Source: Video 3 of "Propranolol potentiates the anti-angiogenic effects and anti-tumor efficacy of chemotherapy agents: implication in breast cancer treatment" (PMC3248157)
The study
The authors test propranolol, a beta-blocker, alone and together with chemotherapy drugs (5-fluorouracil or paclitaxel), on human cancer and endothelial cell lines in culture and in a mouse breast tumour model.

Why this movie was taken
It belongs to a set of four time-lapse videos of HMEC-1 cells (a human microvascular endothelial cell line) seeded on Matrigel, a gel on which such cells can form capillary-like structures. The four conditions are no drug, 10 µM propranolol, 10 nM paclitaxel, or both drugs; this one is probably 10 nM paclitaxel alone. Single panel, transmitted light, no fluorescent marker, 5X objective, 37°C and 5% CO2. One picture every 5 min for 9 h from the start of drug treatment; the clock at top left reads hours:minutes:seconds. No scale bar.

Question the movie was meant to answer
How do the endothelial cells arrange themselves on Matrigel over 9 h under this treatment, and do any structures they form last?

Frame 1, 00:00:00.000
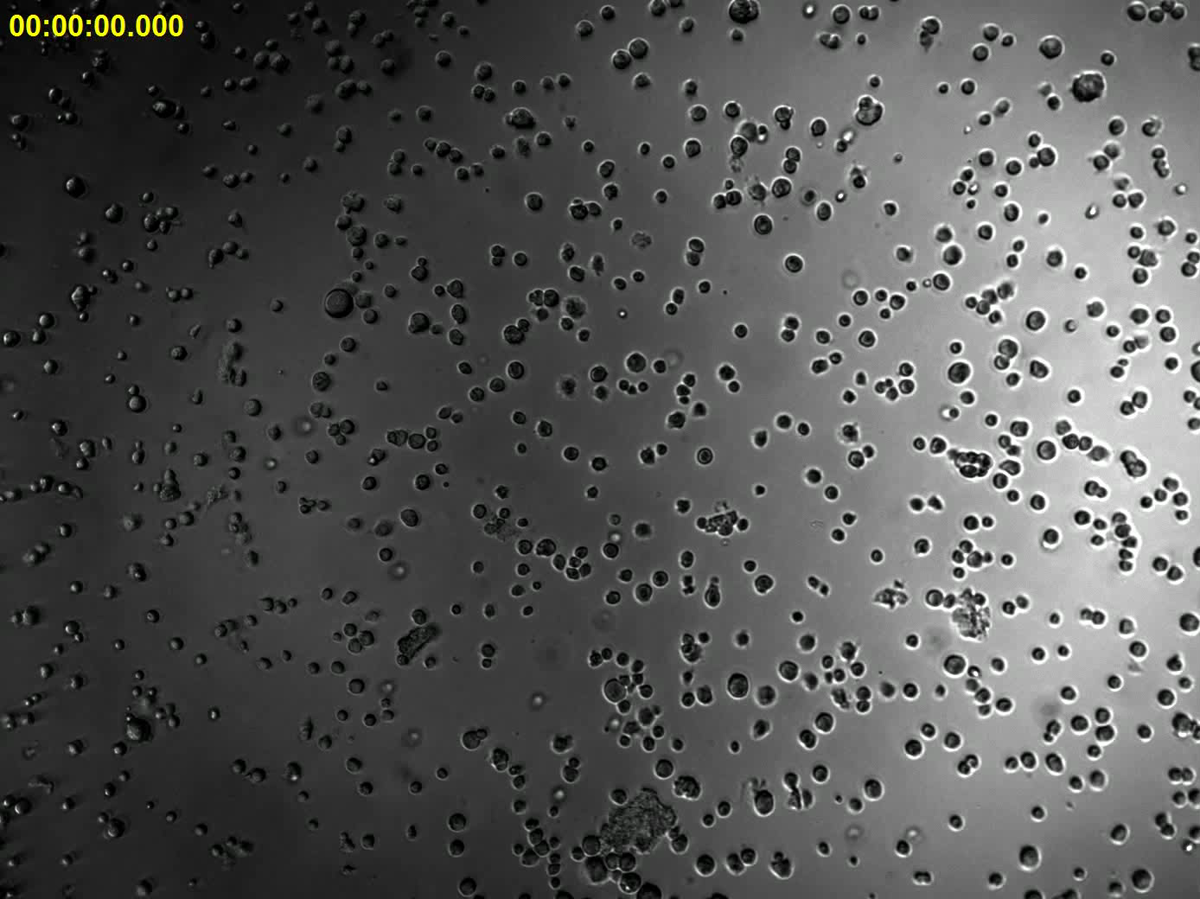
These HMEC-1 microvascular endothelial cells have only just settled on Matrigel and have not begun to organise: nearly all are round, refractile single cells, pairs or small clumps, with no spread edges, protrusions or cords between them. Matrigel is rich in laminin and collagen IV. In other work, endothelial cells bind it through integrins, extend actin-driven protrusions, pull on the soft gel and on each other by actomyosin contraction, and within hours draw together into cords around empty meshes. Such networks depend mainly on cell rearrangement and tension, with little role for division (PMC6834294), and they often break up later as contraction outruns adhesion.

The drug, probably 10 nM paclitaxel, binds and stabilises microtubules. Its effect on endothelial microtubules is disputed: one HUVEC study found that about 0.5 nM halves both microtubule dynamics and tube formation (PMC4506362), while a review cites increased dynamics in HUVEC and HMEC-1 at antiangiogenic doses (PMC3682088). Either change could impair polarity and directed migration without killing cells, so the movie can test whether cells still find each other and whether any cords last. One treated field alone cannot show the size of a drug effect.

The cells are scattered fairly evenly, a few cell diameters apart, close enough for neighbours to reach one another. They vary in size, and several ragged, granular aggregates are probably incompletely dissociated or dying cells carried over from seeding, since the drug has had no time to act.

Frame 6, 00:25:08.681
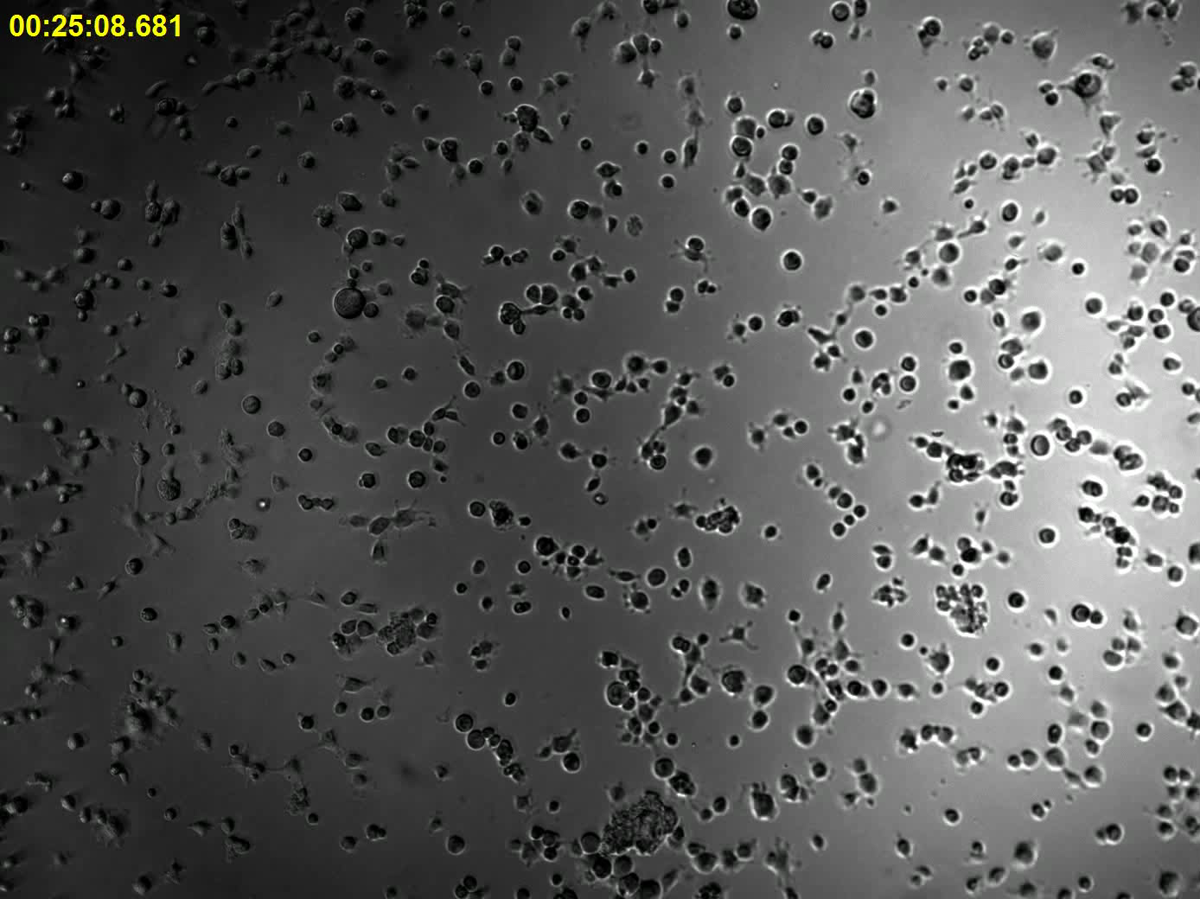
The HMEC-1 cells have attached to the Matrigel and begun probing it. Within about 10 minutes some lose their smooth round outline, and by 15 minutes many carry short spikes or tapered extensions, a few of them star-shaped or spindle-shaped. This speed fits integrin engagement with matrix proteins followed by local actin polymerisation; new gene expression or division is not needed.

Neighbours are already meeting: pairs and small groups have become short chains and branched clusters, so separate cells and clumps fall from about 245 to 160. The cells are spreading as well as meeting, so they cover slightly more gel than at the start and the bare gel between them has not yet opened. Extensions bridging cells suggest both crawling and pulling, though the gel's deformation cannot be seen. No closed meshes exist yet.

The response is uneven. Many cells, including most of the largest, remain round, perhaps because they attach later or are less viable. If this is paclitaxel, it has not blocked early protrusion or contact, which depend largely on actin; 25 minutes may also be too short for its full effect.

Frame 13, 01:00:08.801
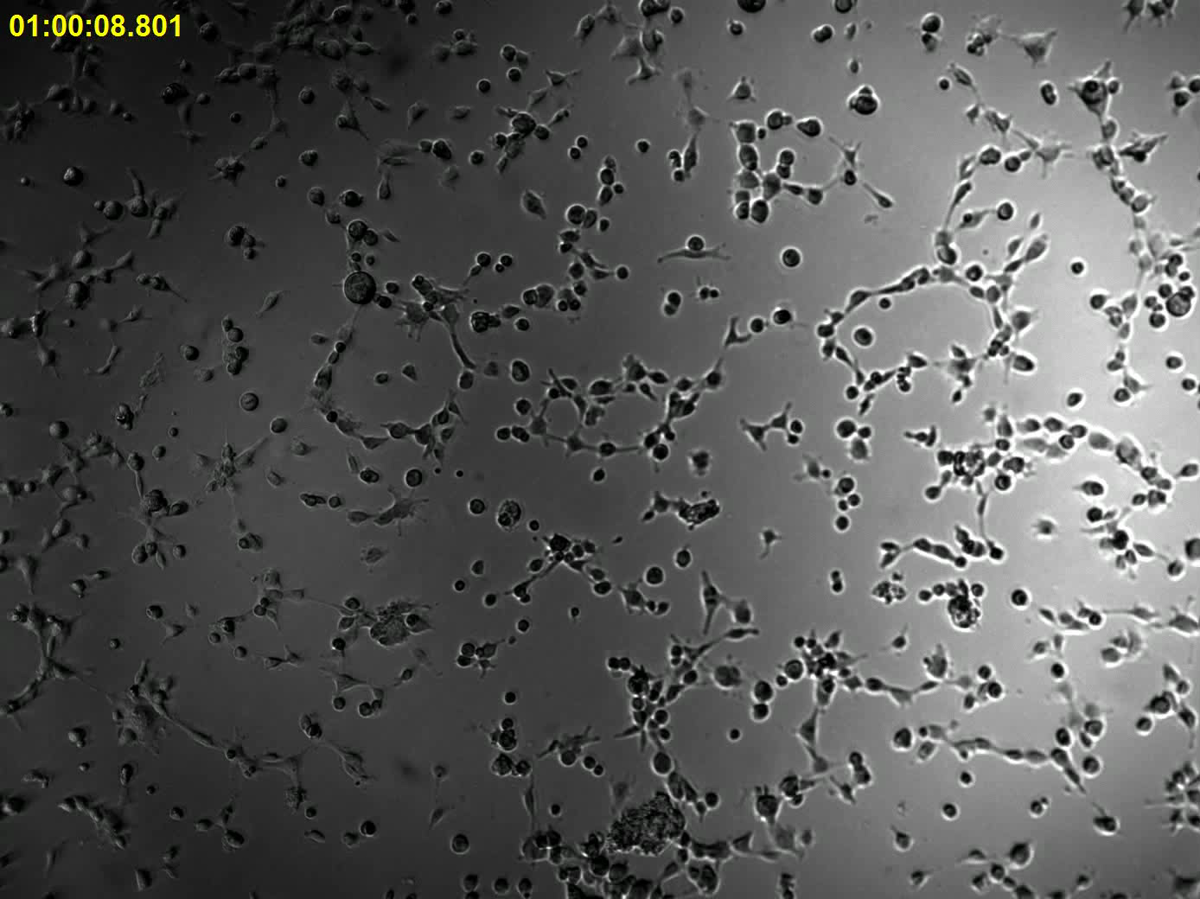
The HMEC-1 cells are now joining local chains into cords, and the first meshes are taking shape. Cells that touched as rounded beads at 25 minutes have stretched along a shared axis, end to end, as expected if actomyosin tension pulls through cell-cell and cell-matrix contacts. One arc of cells straightens by about 40 minutes, and by 55–60 minutes its flanks and a lower chain nearly encircle a patch of gel; a smaller ring forms near the middle of the field. Elsewhere, a thin extension bridges a clump and a neighbouring chain by 40 minutes and persists, so some contacts are stable for at least 20 minutes.

Cells mostly join their nearest neighbours, with clumps often serving as nodes, so the early pattern follows seeding positions. Many round cells remain unrecruited, even inside meshes. If this is paclitaxel, it has not prevented elongation or cord assembly in the first hour; whether the cords last is still open.

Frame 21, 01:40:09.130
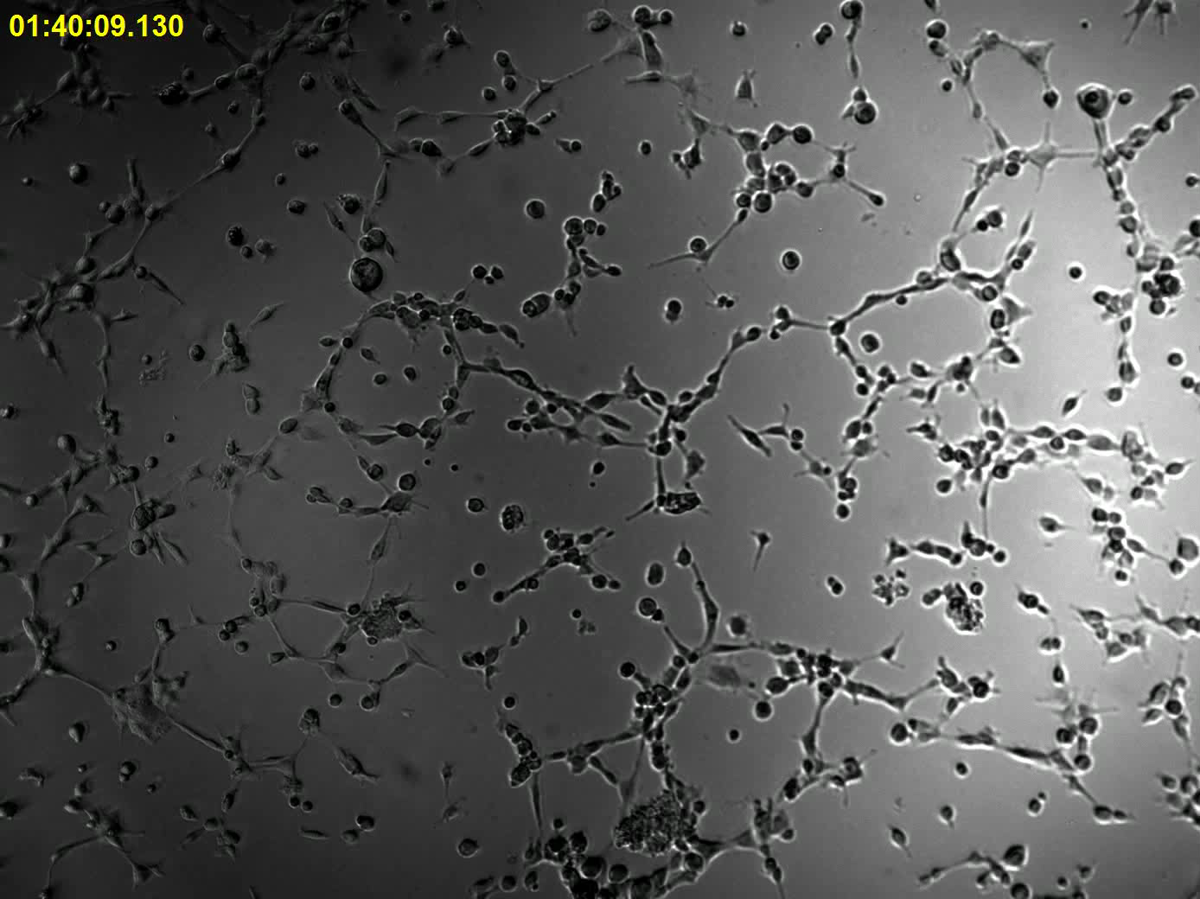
The HMEC-1 cells are now linking local cords into a network spanning much of the field. The left ring joins the central cords by about 25 minutes into this interval; only in the last few minutes does a short cord bridge the remaining gap to the right-hand ring. Cells at free cord ends probably reach across by actin-driven protrusion, then adhesion and actomyosin tension straighten the link. Near the upper right, a star-shaped cell's thin process to the neighbouring cord persists and looks taut, as expected for a load-bearing contact.

The network is already remodelling: the small central ring narrows into closely apposed strands, probably because its sides are pulled together, while the larger right-hand ring stays open. Cell-free gel expands as cells gather into cords, yet many round cells remain unrecruited, including one inside that ring. If this is paclitaxel, it has not prevented long-range connection by 1 h 40 min. The probably untreated field is more fully joined at this time but the propranolol field is not, so a delay is not clear yet.

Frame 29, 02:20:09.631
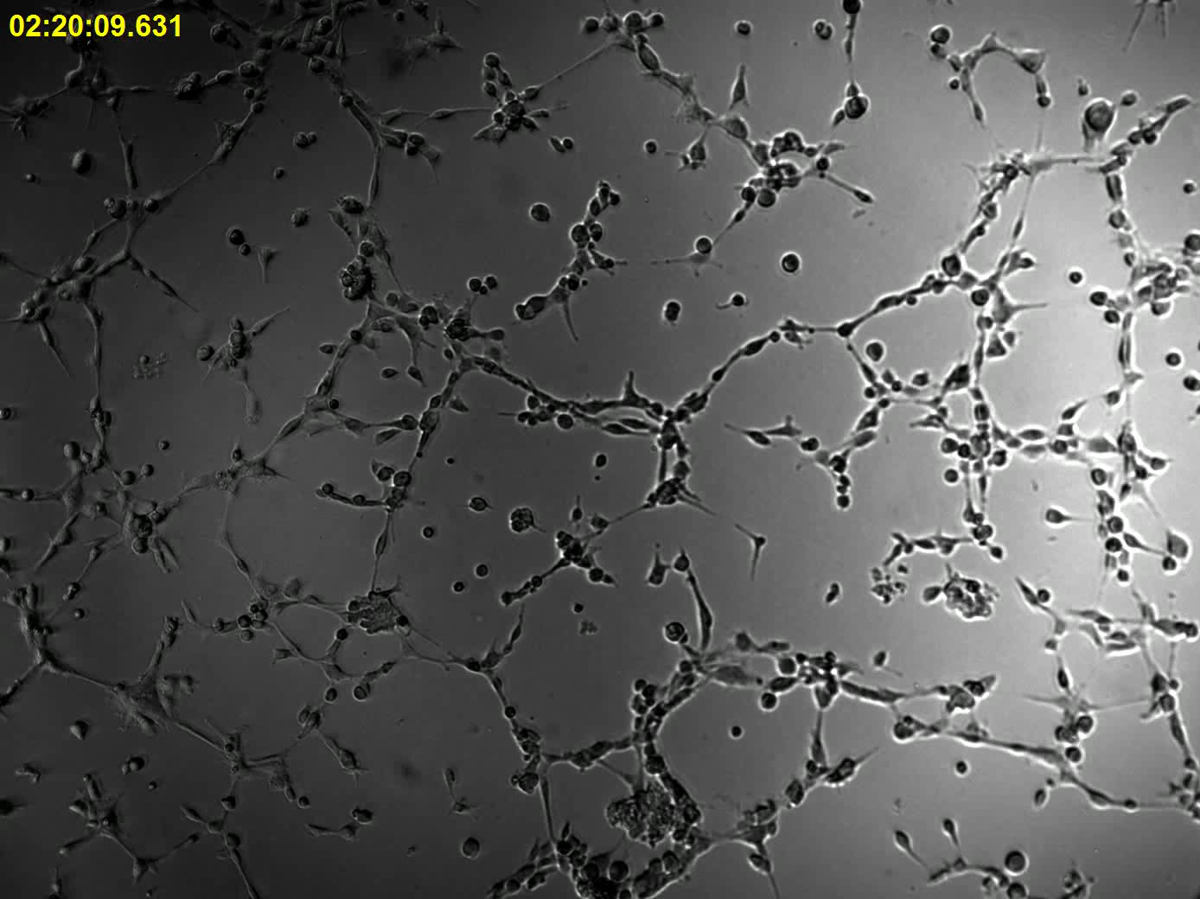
The HMEC-1 cells are consolidating the network: tension is straightening cords while new bridges add meshes. The right-hand ring shows this best. Its bowed right flank loosens, then by about 2:05–2:15 its cells realign into a straight cord running down through the cluster below, so one ring is rebuilt into smaller, straighter-sided meshes. A long thin process also links the star-shaped cell to that ring by about 2:00. The left ring narrows, suggesting further inward pull.

Cells still recruit neighbours across gaps. A formerly isolated group below the centre becomes a link between the lower-left aggregate and the lower network, and by 2:15 a thin bridge reaches a previously solitary spiky cell.

Not every contact keeps its cells: near the upper right, one leg of a cell arch draws back from the cord below and leaves only a fine thread, probably because adhesion there yields under load. This is local remodelling, not general collapse. If this is paclitaxel, the cells can still coordinate pulling and reach neighbours at 2 h 20 min, but they enclose only about 8–13 meshes, against 31–39 in the probably untreated field and about 20 with propranolol.

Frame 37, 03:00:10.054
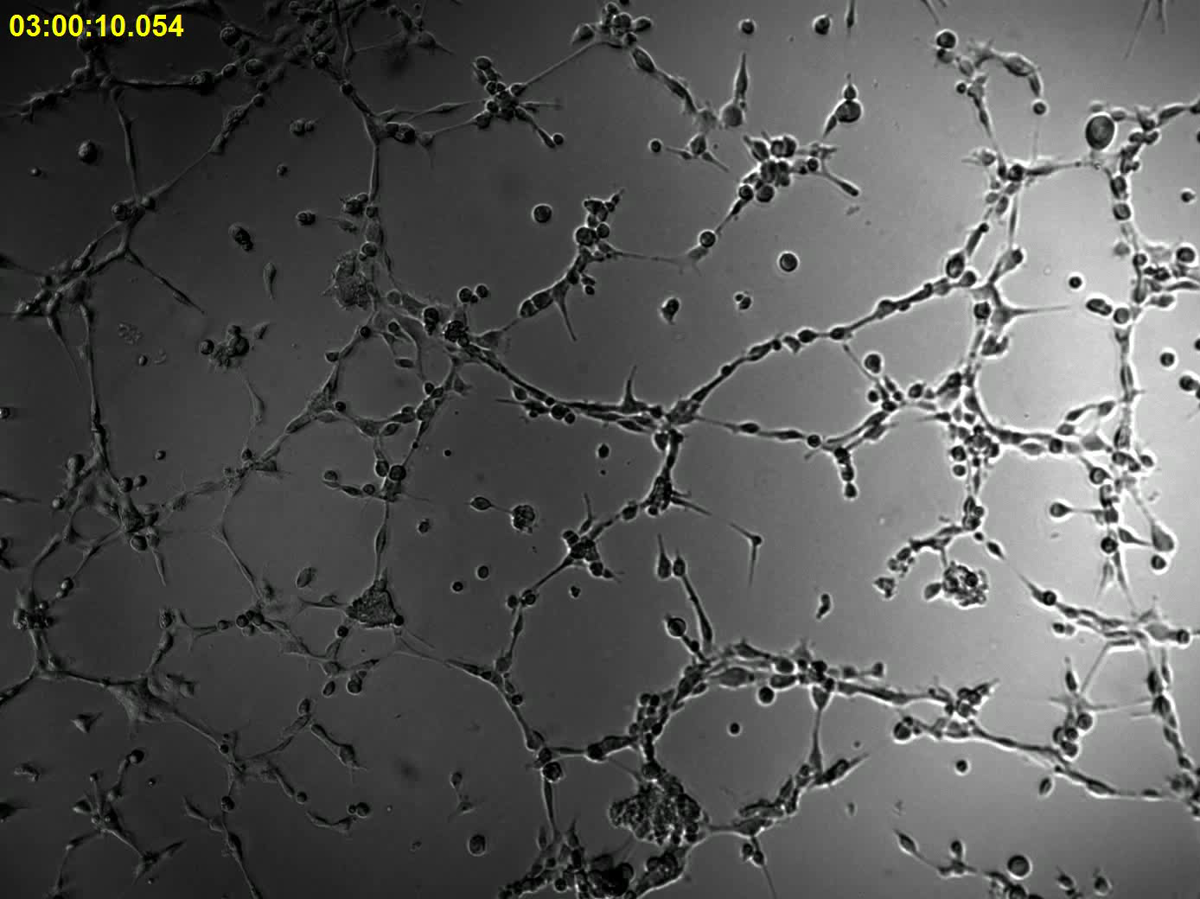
The HMEC-1 network is still gaining links while its cords thicken and merge. On the right, a branch with a free end stretches toward the central junction, meets it by about 2:55, and lies as a straight cord by 3:00, closing another mesh. Above the centre, a separate chain sends a thin tip to the left-hand junction by 2:35–2:40 and becomes a branch of it. Thinning toward the target and then straightening fits protrusion and adhesion, followed by actomyosin pulling.

Tension is also simplifying the network. Below the central junction the paired strands draw into a single cord, and those to its left close up side by side, nearly finishing the collapse of the small ring. To the right, loose cells pack into a dense node, and the adjoining mesh takes on a smooth, rounded corner, as expected when cells share load along a continuous edge.

Contacts still fail locally: near the upper centre, a cord parts from its cluster by about 2:50, and the cluster's cells look rounder. The arch at the upper right, however, strengthens its contact with the cord below through its left leg. At 3 h, assembly still outweighs loss, whatever the drug.

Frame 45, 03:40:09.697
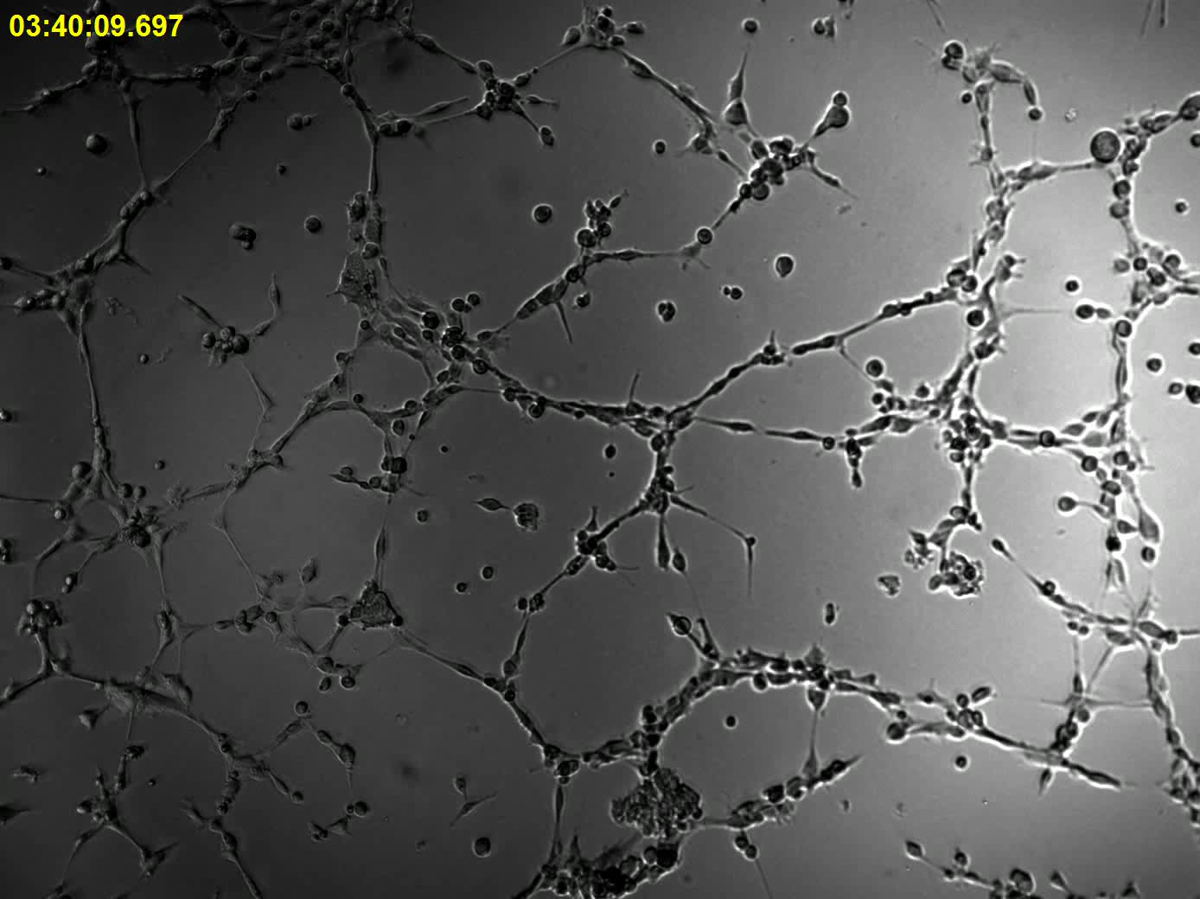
The HMEC-1 network is now being simplified by tension, with fewer, tighter cords, and some of them fail under load. At the upper right, two strands enclosing a small triangular mesh close together from their upper junction downward until they form one cord by about 3:35–3:40, leaving a short cell-bearing spur. Cell-cell adhesion probably zips neighbouring strands together while actomyosin shortens them. On the left, a forked junction tightens in the same way, but its long process has a different fate: its leading spindle-shaped cell reaches a neighbouring clump by 3:25, then the process parts behind it by 3:30, so the cell changes anchors.

Contacts are also still forming. The upper-central cord that had parted from its cluster rejoins it, and the thin strand beyond that cluster thickens. Below the central junction, two cells reach the branch above by about 3:20, leaving only a fine thread to the lower arc.

At the lower right, a long cord draws back from its neighbour: from about 3:20 only a fine thread spans the growing gap, and the cord's end is blunt by 3:40. Such a gradual retreat suggests cells pulled back toward their anchor. The network otherwise holds, so this is not yet general collapse.

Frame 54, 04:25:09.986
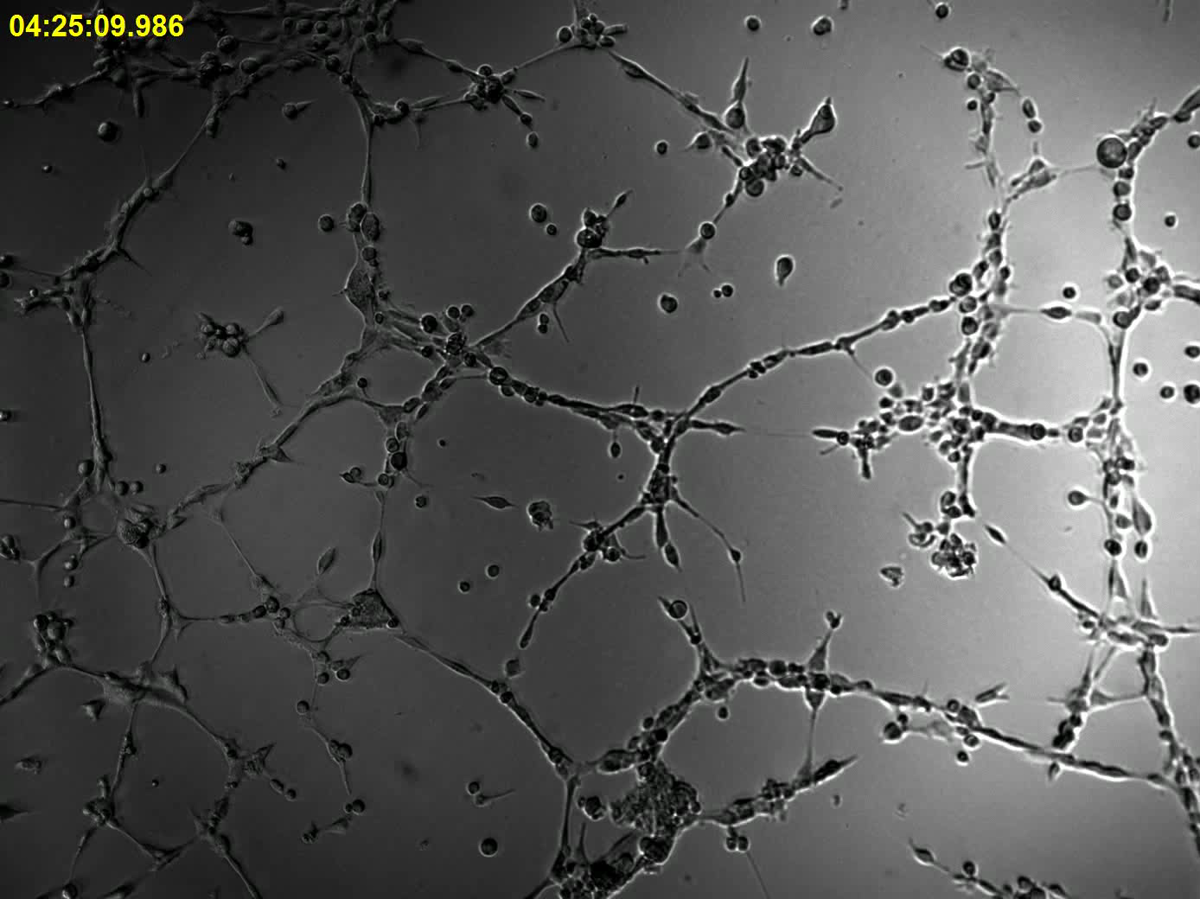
The HMEC-1 network is shifting from building to breaking: it still makes contacts, but several load-bearing cords are now thinning or parting. The cord joining the central junction to the right-hand node loses its cells in the middle by about 3:45, leaving a fine thread that lengthens until about 4:15 as cells pull back toward each end. Below the junction, the thread from the branch to the lower arc parts by about 3:50, and the left side of that large lower mesh opens by about 4:20, leaving a free, tapered end. Gradual thinning suggests that cells retreat toward their anchors as tension outruns adhesion. At the right-hand node, cells in the adjoining branch become rounder and more loosely packed, consistent with weakening adhesion.

Repair continues. A cell moves along the thin thread across the upper right mesh, turning it into a cell-bearing bridge. At the lower right, the cord that had drawn back from its neighbour reconnects by about 4:05, so that loss was reversible. The main framework persists. Normal network ageing could explain the losses as readily as paclitaxel; this field cannot separate them.

